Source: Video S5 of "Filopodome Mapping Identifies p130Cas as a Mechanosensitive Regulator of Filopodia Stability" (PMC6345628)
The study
The authors map where about 80 proteins linked to cell adhesion and migration sit within filopodia, the thin actin-rich protrusions cells use to probe the extracellular matrix. They mainly use human U2OS osteosarcoma cells in which filopodia are induced by expressing the motor protein myosin-X (MYO10), and follow selected proteins in live cells.

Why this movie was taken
It is one of several live recordings, each following a different protein alongside MYO10. A U2OS cell transiently expressing MYO10-mScarlet and ITGA5-GFP (integrin alpha5, a subunit of a matrix adhesion receptor) was plated on fibronectin for 2 h, then imaged on an Airyscan confocal microscope. No drug or knockdown is applied. Left panel: merge, ITGA5 green and MYO10 magenta (overlap looks pale or white); MYO10 is used to mark filopodia tips. Right panel: ITGA5 alone, in grey. Printed clock 00:30 to 29:30, read as min:s (format not stated); about 15 s per frame, worked out from the frame count. Scale bar 15 µm.

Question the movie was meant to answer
Where is ITGA5 located along filopodia, relative to MYO10, and does this change over time?

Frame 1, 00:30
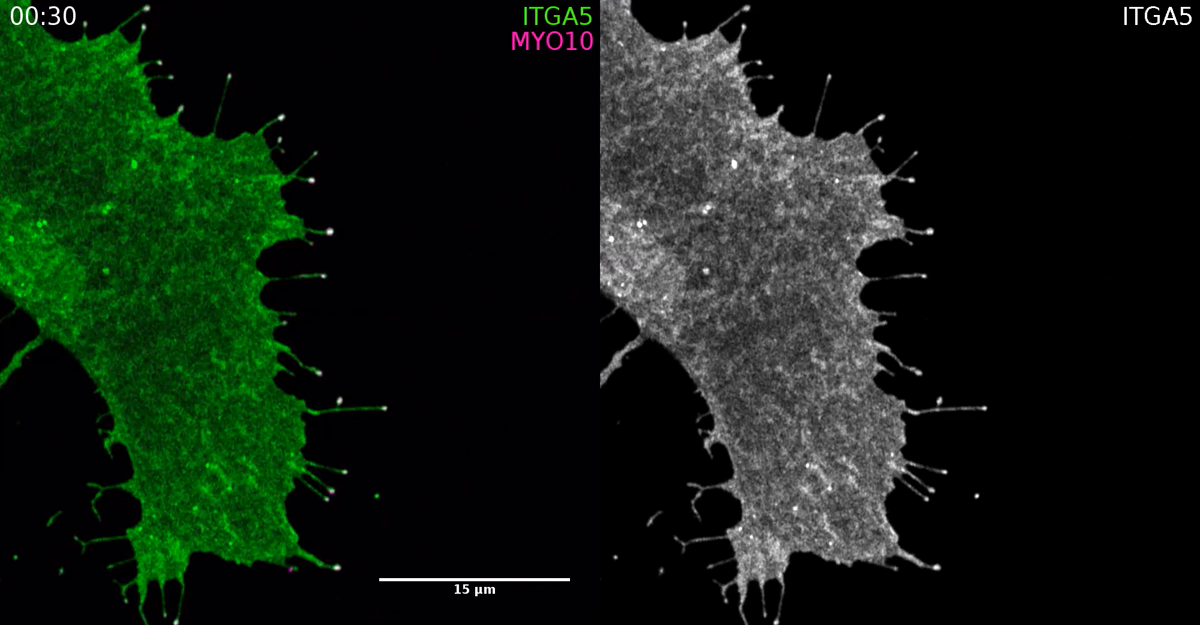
This U2OS cell explores fibronectin with filopodia, thin membrane fingers around parallel actin bundles whose barbed ends point outward. From other work, MYO10 walks along these bundles toward the tip, and its FERM domain can bind integrin β tails. ITGA5 pairs with β1 to form the main fibronectin receptor. In fixed U2OS cells like these, the FERM domain proved necessary to activate β1 integrin at tips but not to bring it into filopodia (PMC8456781), so ITGA5 probably enters mainly by diffusing in the membrane and is held at tips by MYO10 or ligand. The movie tests whether the receptor concentrates with MYO10 at tips or lines the whole shaft, and whether that changes.

After about 2 h of spreading, the cell already carries many filopodia, a few micrometres long, along its outer edge, often rooted at points between concave arcs of membrane. ITGA5 covers the cell surface as a mottled sheet and continues along the shafts, so it is not restricted to tips. Many tips nevertheless hold a brighter ITGA5 spot that overlaps MYO10, suggesting local enrichment. Bright dots over the cell body are probably endocytic or secretory vesicles, and short streaks in the lower lobe may be matrix adhesions. On the opposite side, branched, crooked processes contain ITGA5 and mostly lack MYO10, so they may be retraction fibres; one fibre end and a few isolated spots near it keep weak MYO10, suggesting that these were once filopodial tips. One frame cannot show whether tip receptor is stably anchored or exchanging.

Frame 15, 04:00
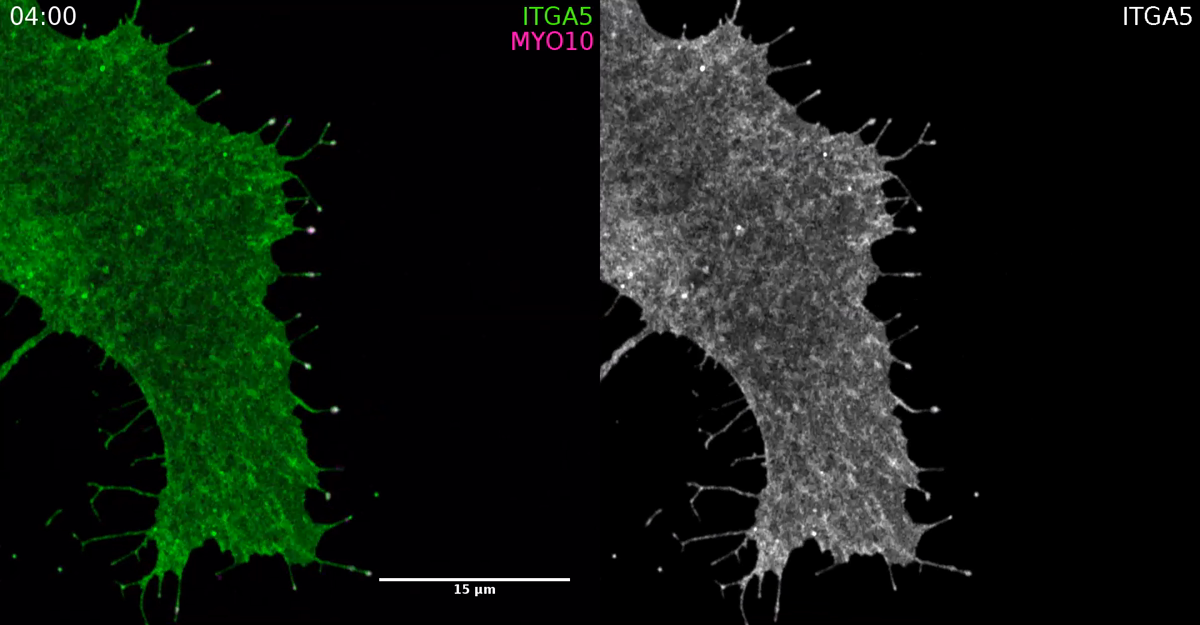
The visible part of the cell is retracting on one side faster than it protrudes on the other. Its concave flank retreats by roughly 3 µm, while the outer edge advances by only about 1 µm along the arm and nearly 2 µm at the outer corner of the lower lobe, so the arm narrows as it shifts outward. Several outer bays become shallower, probably because actin-driven lamellar protrusion advances between filopodial roots, and some filopodia shorten as their tips draw back or their bases are overtaken. One long filopodium loses nearly 4 µm as its tip withdraws. On the opposite flank, the branched processes stay almost fixed at their far ends and become more exposed. This supports the retraction-fibre reading: ITGA5-containing membrane left tethered to fibronectin, mostly without MYO10, although weak MYO10 persists at one fibre end.

At outer filopodia, ITGA5 still lines shafts and brightens at many MYO10-marked tips even as individual filopodia turn over, so the tip enrichment is recurrent rather than a feature of a few long-lived filopodia. In the lower lobe, ITGA5 streaks become more elongated and aligned, consistent with integrin clusters maturing under actomyosin tension, though no adhesion marker confirms this.

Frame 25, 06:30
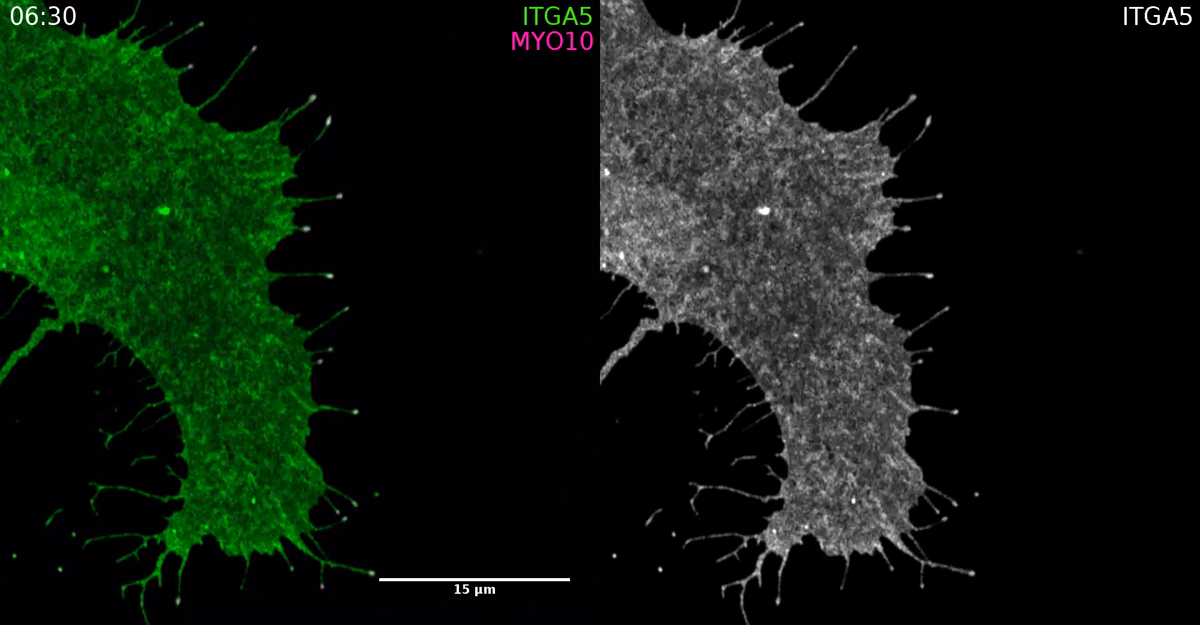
The cell continues to shift sideways, but now part of its leading side also withdraws. Along the middle of the outer side, the edge advances by about 1.5 µm, while the concave flank retreats by a similar amount and exposes more of the retraction fibres. The outer corner of the lower lobe pulls back, yet the far end of its filopodium barely moves. This filopodium therefore lengthens from its base, probably because its tip is held on fibronectin.

Elsewhere, true outgrowth occurs: near the upper edge, a filopodium reaches about 6–7 µm late in the interval, probably driven by actin polymerisation at its tip. ITGA5 lines its shaft, and many longer filopodia still carry ITGA5 spots overlapping MYO10, so tip enrichment accompanies extension.

The lower-lobe ITGA5 streaks are now less distinct, favouring remodelling over the steady maturation I suggested earlier. Bright ITGA5 puncta shift by micrometres within the cell body, consistent with vesicle trafficking, though their direction and fate remain unclear.

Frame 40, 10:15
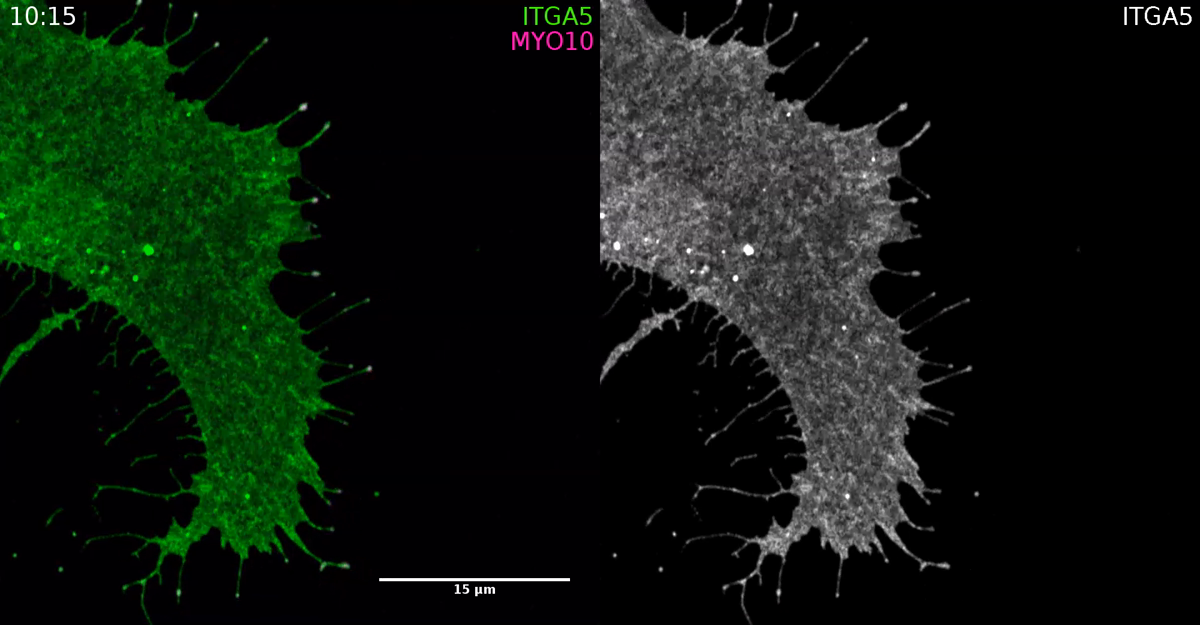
The lower arm of the cell is narrowing, because its concave flank keeps retracting (about 1.5 µm) while the outer edge near its end also withdraws into a spiky margin. Retraction fibres on the concave side lengthen as the edge recedes from their nearly fixed far ends, consistent with lasting attachment to fibronectin. The outer-corner filopodium I thought was held there has now drawn its tip back by roughly 2 µm, so any anchorage was temporary.

Higher on the outer side, filopodia go through a cycle of growth and withdrawal. A filopodium below a deepening bay doubles in length to about 7 µm by 08:30, then draws back to about 5.5 µm; a neighbour reaches about 4 µm and also shortens slightly. The filopodium that crosses the bay shortens from nearly 5 to under 3 µm as its tip withdraws. ITGA5 lines the shafts in all of them and still brightens at several MYO10-marked tips, so tip enrichment does not predict growth or retraction.

A large ITGA5-rich compartment elongates and moves, and more bright puncta gather near the retracting flank by the end. Endocytosis and recycling of integrin could explain this, but vesicles entering the focal plane could too.

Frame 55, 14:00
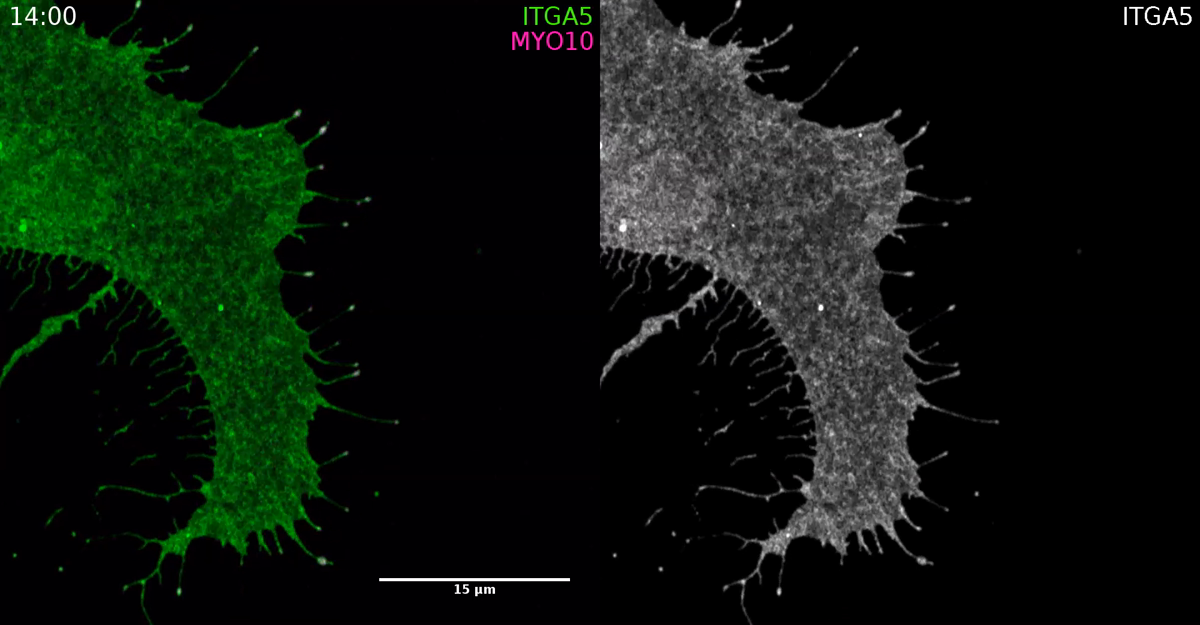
The cell is converting a filopodium-studded outer edge into continuous lamella. On the upper outer lobe, membrane fills the gaps between filopodial roots until the ragged margin becomes a smooth bulge, probably pushed by branched actin. Its two uppermost filopodia each shorten by about 1 µm, partly because the edge overtakes their bases and partly because their tips draw back; both keep bright ITGA5 and MYO10 spots. Short ITGA5 streaks pointing toward the edge appear behind it, then fade; they could be transient adhesions or engulfed filopodial roots.

New filopodia reach 4–5 µm from this lobe. Farther down, one pushes its tip out by about 4 µm and stops by about 13:15, then holds its length. ITGA5 lines these shafts, and spots still mark several MYO10-positive tips, but this longest filopodium has only a modest one, so strong enrichment is not needed for growth.

The concave flank retreats another 1 µm, exposing more retraction fibres; the edge above the outer lobe also withdraws. Most bright ITGA5 puncta are gone by the end, so their earlier gathering near the flank was temporary. Trafficking, fusion or leaving focus could explain this.

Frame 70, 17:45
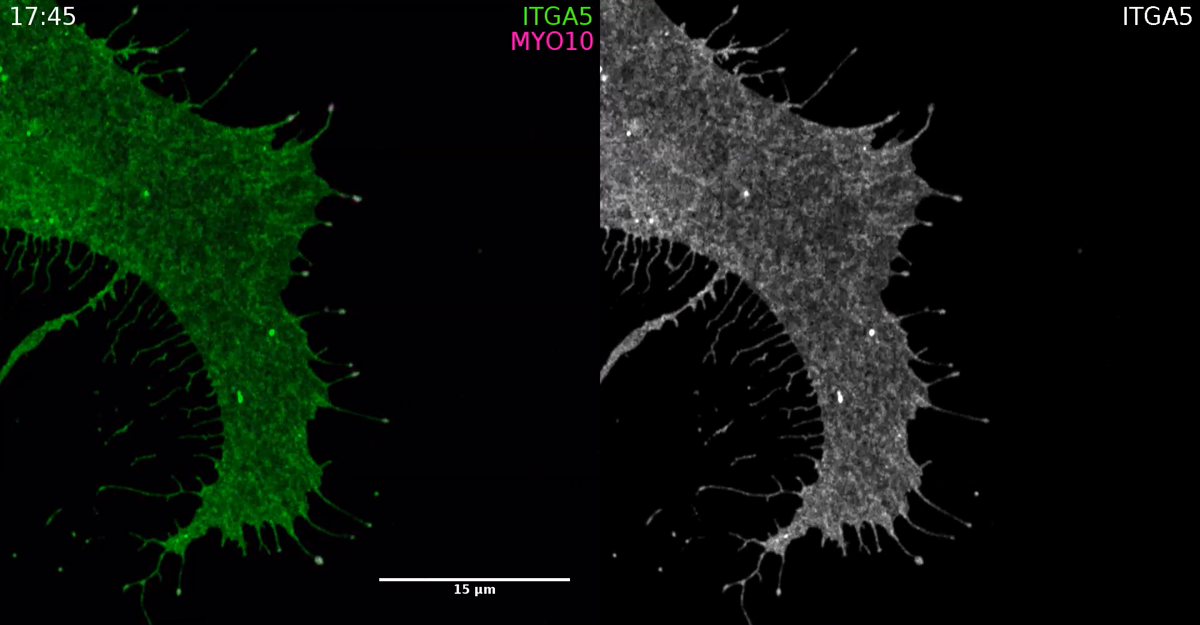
The outer lobe's conversion to smooth lamella, described at 14:00, proves short-lived. Its rim scallops into points and concave arcs, and membrane withdraws at its upper corner, leaving a notch between two filopodia. ITGA5 streaks reappear behind the scalloped rim, several running toward filopodial roots. This favours actin bundles or adhesions persisting beneath the membrane, which could hold the points while the rim sags between them.

Just below, the edge advances about 1 µm late in the interval, filling a bay and overtaking the base of a filopodium whose tip barely moves. The upper edge does the reverse: it retreats 1–2 µm while several tips stay almost fixed, so shafts there become exposed and crooked like retraction fibres. The concave flank also keeps retreating.

A corner filopodium lengthens to about 3.5 µm while two lower ones shorten by about 1 µm; ITGA5 lines all three, and tip spots persist at many MYO10-marked ends. Bright puncta return and appear farther down the arm, probably as moving vesicles.

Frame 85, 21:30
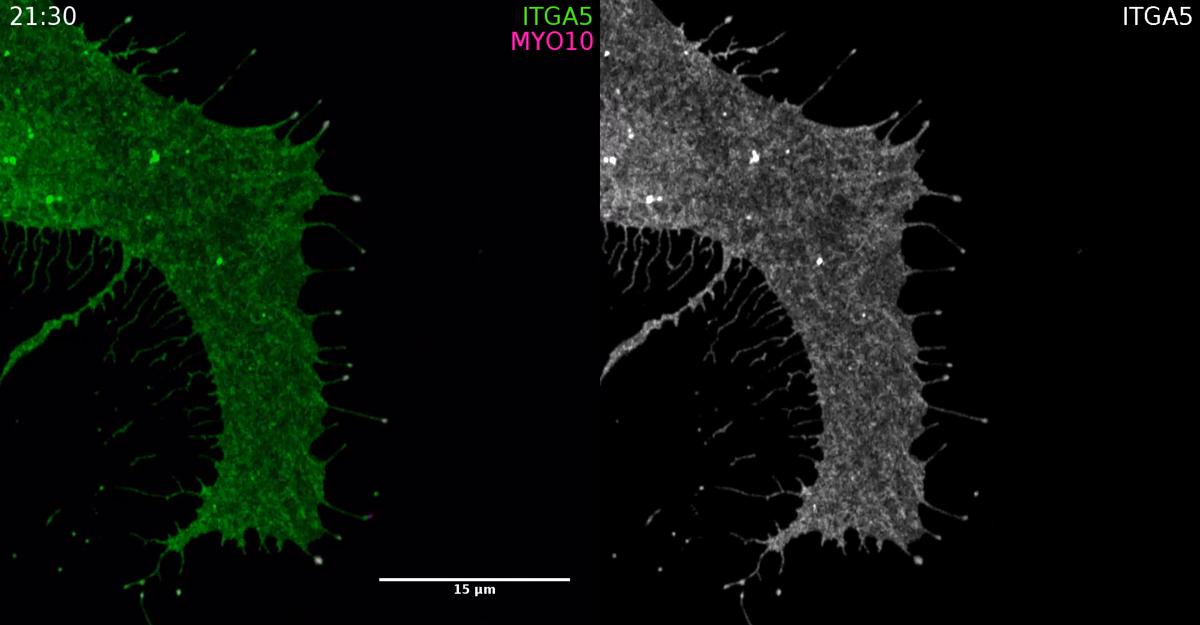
The lower arm is broadening outward again, reversing the withdrawal seen at 10:15. Its outer corner advances by about 2.5 µm by 20:15, then holds, and engulfs most of one filopodial shaft whose bright tip stays fixed. Membrane also fills the deep bay above the arm, while part of the outer lobe edge sinks back by 0.5–1 µm. Lamellar protrusion has therefore shifted down the outer side, probably with local actin assembly.

On the lower side, the cell leaves receptor behind. A filopodium there loses its visible shaft near the tip at about 19:15, so its MYO10- and ITGA5-rich tip becomes an isolated spot that does not move. By 20:30 a long retraction fibre also breaks from its end spot. The tips are probably held by integrin on fibronectin while the shaft thins and severs, though a shaft too thin or out of focus could still connect them.

From the retreating lobe, two filopodia lengthen to about 4–5 µm. Their tips move outward, so this includes real growth as well as exposure of their bases. ITGA5 lines both shafts and marks most tips. One corner tip at 21:30 shows MYO10 with little ITGA5, but the two overlapped there 15 s earlier, so movement between channel exposures may account for it.

Large ITGA5 puncta, some clustered or elongated, appear in the upper cell body and shift by micrometres, while those in the lower arm disappear. Endosomal trafficking is likely, but this does not establish delivery to filopodia.

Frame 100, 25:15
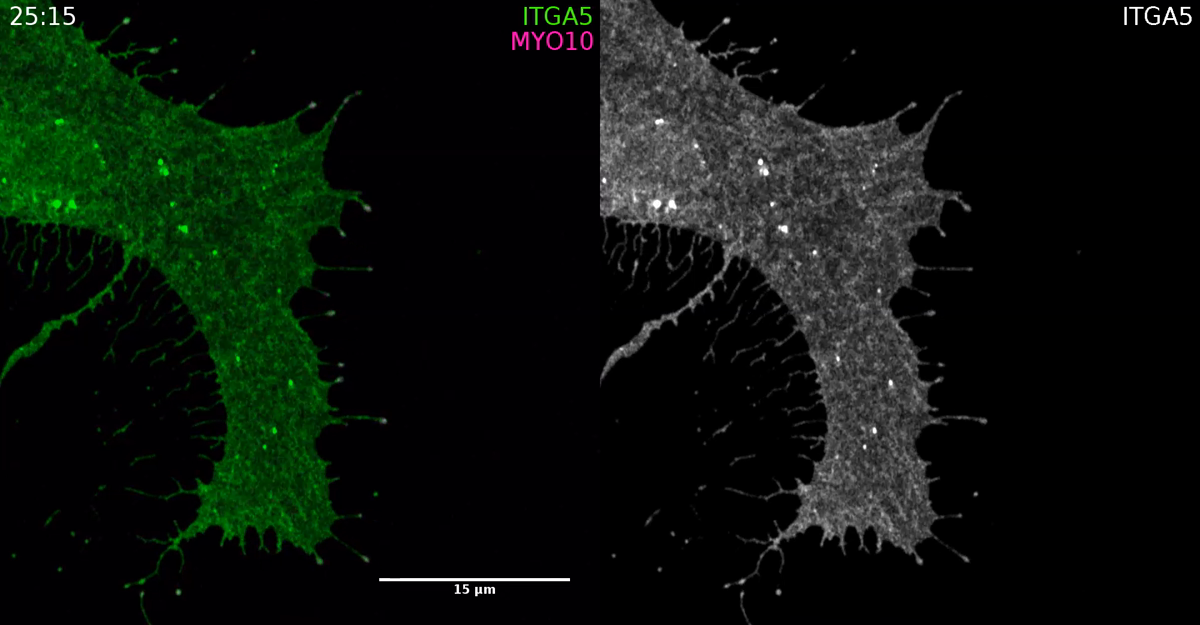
Protrusion has returned to the outer lobe that was sinking back at 21:30. A corner filopodium extends in a burst, its tip moving outward by nearly 4 µm between 21:45 and 22:30. At about 5 µm/min this is a speed plausible for actin polymerisation. The edge below it then advances by about 2 µm, surrounding the base of another filopodium whose tip moves outward less. Lamellar membrane probably fills in along existing bundles, while a notch persists between lobe and arm.

The bright spot of the growing corner tip, ITGA5 and MYO10 together, spreads out and fades during the burst, then re-forms at the new tip by 22:30 and stays bright until 25:00. At 25:15 the tip jumps out by another micrometre and both signals fade there again. Elongation therefore does not need a concentrated spot, and the two proteins seem to regroup once growth slows. In other cells MYO10 reaches the tip first and β1 integrin then accumulates there, more as if caught by a sink than carried (PMC5651867); at 15 s intervals I cannot see that order here.

Lower down, a filopodium keeps an ITGA5-bright tip in almost the same place, consistent with anchorage. At the arm's corner, the filopodium whose tip looked ITGA5-poor at 21:30 shows both proteins again and has shortened, and a neighbour about 3 µm long now projects below it.

The concave flank barely retreats. ITGA5 puncta rearrange in the cell body and reappear in the arm, compatible with endosomal traffic.

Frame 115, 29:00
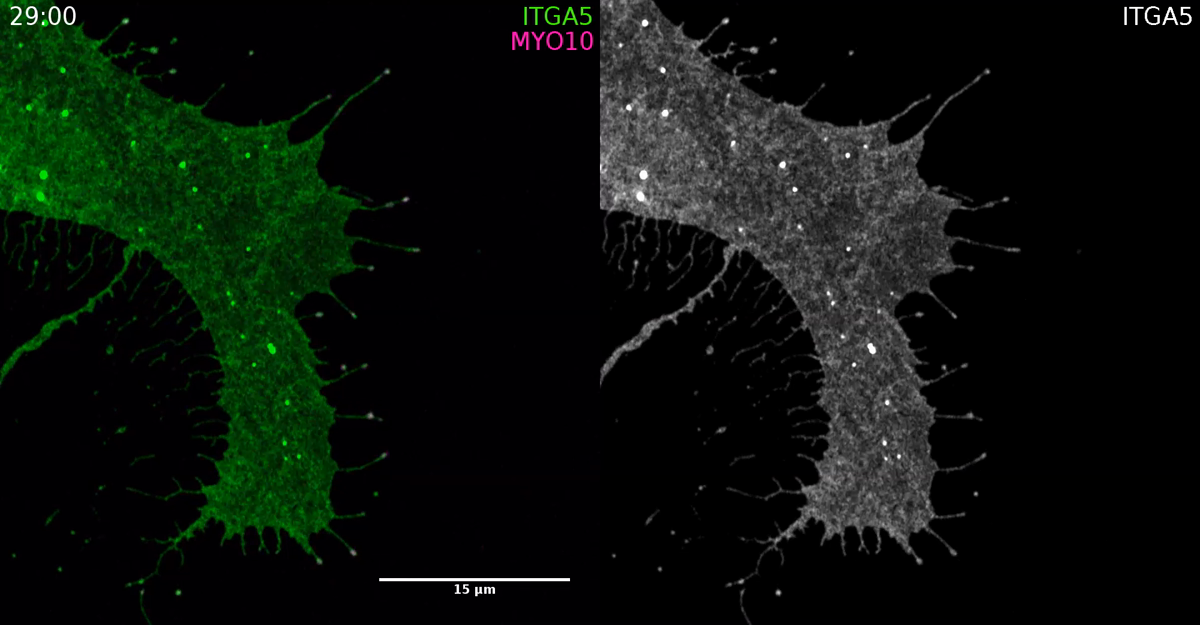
The outer lobe is protruding again, now as a fan of lamella with filopodia extending beyond it. Its lower face fills in first, covering about half of a 3 µm net advance by 26:00, and the rest follows more slowly. The new lamella has a dimmer ITGA5 signal, about 70% of the older surface, perhaps because it is thin or because receptor supply lags behind spreading.

The corner filopodium regains its bright tip spot within 15 s of the extension seen at 25:15, then grows in steps: about 2 µm between 26:15 and 26:45 and about 1.5 µm between 28:00 and 28:30. In the first step, the new tip runs ahead of the spot and is faint in both ITGA5 and MYO10, and both are concentrated at the new end 15 s later. In the second, mainly MYO10 fades before recovering. Tip clusters therefore seem to be left behind by fast growth and then catch up or reassemble. Two lobe filopodia also push their tips beyond the advancing edge, so they genuinely elongate, probably by actin polymerisation. ITGA5 lines these shafts and forms modest tip spots with MYO10.

Arm filopodia keep turning over while the concave flank stays nearly still, so protrusion and rear retraction are not tightly coupled here. ITGA5 puncta thin out, then become numerous again by 28:30. Between 28:30 and 29:00 a large paired spot appears successively farther down the arm; if it is one compartment, it moves outward at roughly 0.3–0.45 µm/s, consistent with an endosome on microtubules.

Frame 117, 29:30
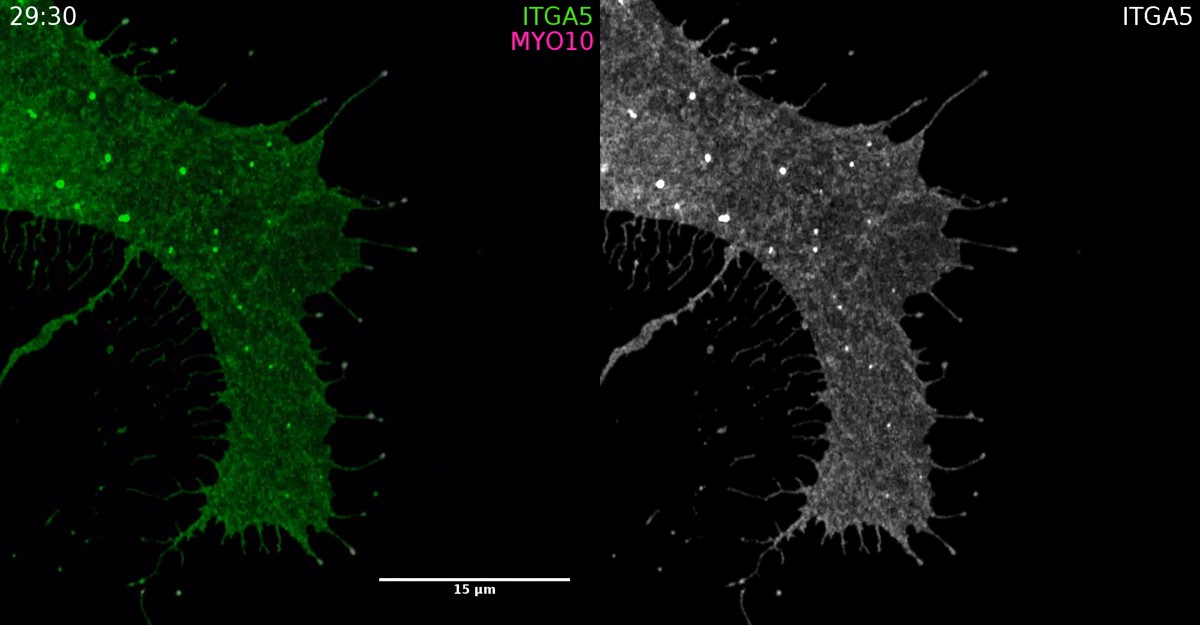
Over these last 30 seconds the cell's outline pauses while its interior stays busy. The lobe, arm and concave flank keep their shapes, and most filopodial tips shift by less than about 0.5 µm, within frame-to-frame wobble. One arm filopodium is an exception: its tip bends back by more than 1 µm in 15 s and meets a neighbouring MYO10 spot that had seemed detached, carrying ITGA5 with it.

The ITGA5-rich compartments inside rearrange quickly. The large paired spot that had been travelling outward leaves the arm, and similar elongated spots appear nearer the cell body, the last beside the concave flank. If these are one compartment, it has reversed and moved inward at roughly 0.5 µm/s, a speed typical of microtubule motors. Endosomes carry both kinesin and dynein and often reverse (PMC9845747), so this is probably an endosome switching motors, with dynein likely on the inward run. At 15 s sampling I cannot prove its identity. Another bright spot in the cell body barely moves, so motility differs between compartments.

ITGA5 still lines the filopodial shafts, with spots at many MYO10-marked tips. Across the movie, tip enrichment is common but fluctuating, and it does not predict growth. Whether these compartments supply the tips remains untested.

